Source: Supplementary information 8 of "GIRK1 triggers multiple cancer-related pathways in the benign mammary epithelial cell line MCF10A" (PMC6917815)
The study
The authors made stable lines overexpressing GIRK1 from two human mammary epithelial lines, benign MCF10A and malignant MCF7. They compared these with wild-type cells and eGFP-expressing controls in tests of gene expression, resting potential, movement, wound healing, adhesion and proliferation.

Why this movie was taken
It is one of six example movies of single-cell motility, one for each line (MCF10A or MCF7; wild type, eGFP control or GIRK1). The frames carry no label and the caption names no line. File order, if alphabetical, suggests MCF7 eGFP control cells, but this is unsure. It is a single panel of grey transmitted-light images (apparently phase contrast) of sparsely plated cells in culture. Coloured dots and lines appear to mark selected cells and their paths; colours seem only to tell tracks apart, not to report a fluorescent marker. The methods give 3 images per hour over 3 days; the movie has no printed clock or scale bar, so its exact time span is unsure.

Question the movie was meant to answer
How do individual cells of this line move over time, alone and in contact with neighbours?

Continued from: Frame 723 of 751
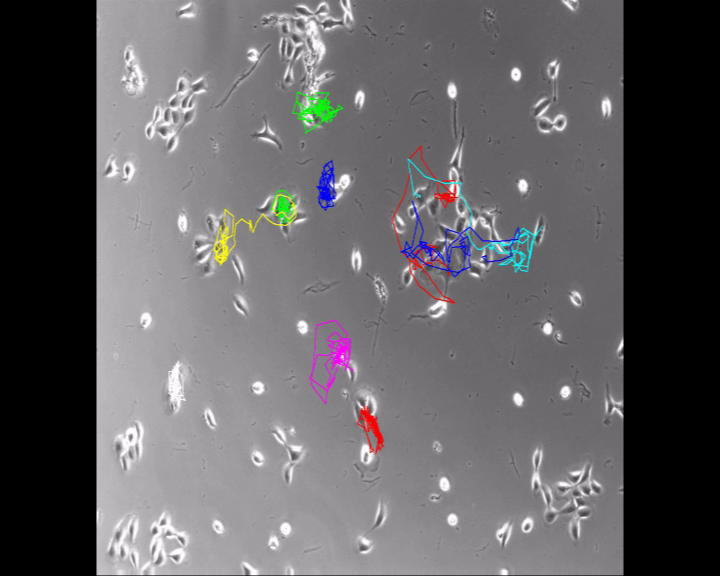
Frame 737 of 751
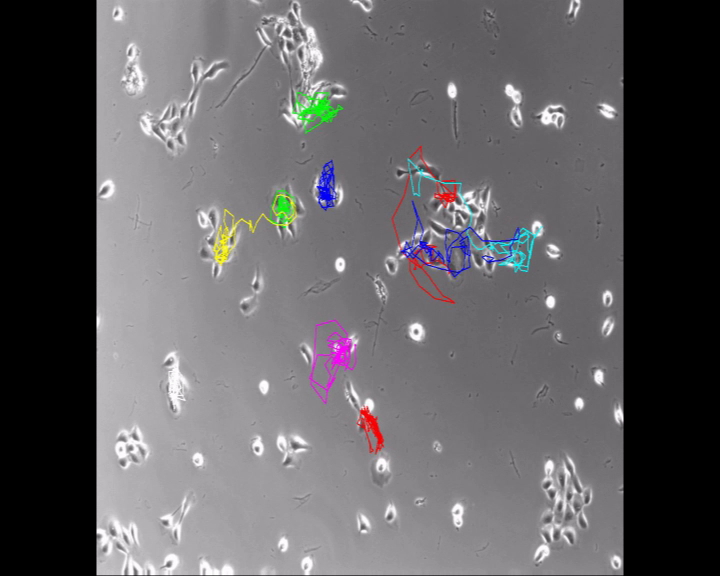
The central network has partly contracted and broken, so this connection was short-lived too. The slender cell let go of the fibre, and a round cell soon sat at the top of the upper cluster, possibly the same cell retracted. Neighbours then packed into a compact cluster there, probably through contraction. The traveller turned back toward two stretched cells now set apart from that cluster.

Tension reshapes other groups differently. The rosette drew out into a long chain with a dense lower end, while the lower-right chain folded into a tight group, with division or arrivals possibly adding members. Near the upper right edge, cells linked into a chain that quickly split into two small clumps.

The two spindles from the left tracked group joined each other. On the right, two round cells came together as a two-lobed pair, so this shape here more likely means contact than cytokinesis. Just beyond the shuttling spindle's lower end, a formerly slender cell spread a broad flat margin, suggesting renewed protrusion.

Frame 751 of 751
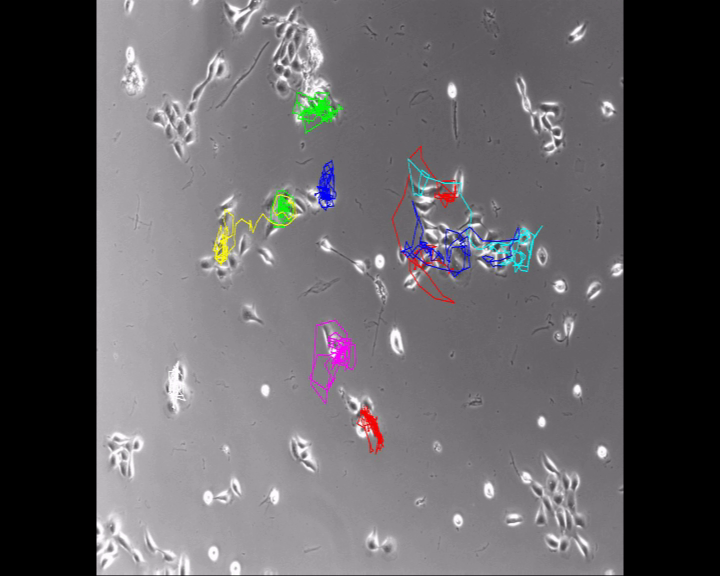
The cells end the movie as they have behaved throughout, pulling contacts apart and making new ones. The compact cluster above the central group dropped onto it, its cells lengthening side by side, then opened into an angular network linked to the trio. Contraction drawing in followers, then competing traction, would explain this. The traveller stayed among the upper cells.

Division probably continues too: a lone round cell left of the central group became two-lobed, then was followed by two slender cells joined by a long strand, most likely daughters with a late link. The earlier two-lobed pair on the right instead parted, supporting brief contact there.

Near the upper right edge, the two clumps rejoined as one branched chain, so their split was temporary. The spindles from the left group parted again, and the broad margin near the shuttling spindle was lost quickly.

Overall, all ten tracked cells kept moving, but about half stayed in tangles near their origins and one wandered out and came back. The other four ended roughly three cell lengths or more from where they began, and no contact made them settle.

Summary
These sparsely plated mammary epithelial cells balance traction, which pulls them apart, against division and adhesion, probably cadherin-based, which group them. The 751 frames hold only 106 distinct pictures, each repeated about seven times, so I give frame numbers. At three pictures per hour that is about 35 hours; if only every second picture was kept, it is about three days.

At frame 1, about thirty compact cells lie singly or in small contacts. By 101 they protrude, pivot and reverse, gaining little distance. Probable divisions and encounters build small groups by 201, but by 301 these groups loosen and shed members. By 401 some cells make longer directed runs between groups. Growth exceeds dispersal in several places by 493. Between 573 and 629, cells stretch across gaps and bridge the central group to the trio; by 643 many scatter and round up. Tracked cells cross the bridge in both directions, one reaching the untracked upper cluster by 665 and its far side by 679. A near-continuous network forms by 723, partly breaks by 737 and reconnects by 751. The field then holds well over a hundred cells, roughly a fivefold rise, with arrivals possibly contributing.

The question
The movie answers partly. Cells move almost constantly but with low persistence. Of ten tracked cells, about half stay in tight tangles, one wanders and returns, and four end roughly three cell lengths or more from their start, often after turning back (401, 609, 679, 751). Neighbours do not simply stop or repel a cell: cells join, slide, stretch and separate (201, 301, 573, 629), and some travel through groups (629–679). Contact may steer a cell, but no consistent rule emerges.

Speed and persistence need a scale and time base. Crowding allows track swaps, and one unlabelled movie cannot identify the line or show any effect of GIRK1. In earlier work, MCF-7 cells overexpressing GIRK1a moved faster than fluorescent-protein controls (PMC4983040), so the comparison with the other lines is what matters.

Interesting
First, one tracked spindle stays put at first, then from about frame 71 shuttles along nearly the same short axis to the end; another tracked cell nearer the left edge does likewise. They may repeatedly reverse a front-rear axis, or follow a substrate feature. The confinement is clear, the cause is not. A second cell shares the spindle's axis from about 449, so contact may matter later. Rac and RhoA sensors on uniform and patterned substrates would separate these explanations.

Second, relatives divide in step. Near the upper right edge a pair rounded together and became four (149–157); those four rounded together and became about eight (435–471), 40 pictures later. That is a cycle of about 13 hours at three pictures per hour or 27 hours if every second picture was kept; the longer is more usual for such cells and favours a three-day movie, without proving it. In leukaemia cells, sisters' cycle lengths correlate strongly (PMC6303304), so inherited timing could explain this. I am fairly confident of the synchrony. Three lower-left cells also rounded together and became about six (609–643), but their kinship is unknown. Lineage tracing with a cell-cycle reporter would test inheritance against a local or medium-wide cue.

Third, some cells appear to round, lengthen again and show no clear gain in number (643–665, 701–723). This could mean reversible loss of adhesion, allowing detachment and resettling. I am moderately sure, since identities can be lost and one rounded body on the right did give two cells (679–701). Histone, viability and focal-adhesion markers would distinguish this from mitosis or death, and fresh medium would test for culture stress.

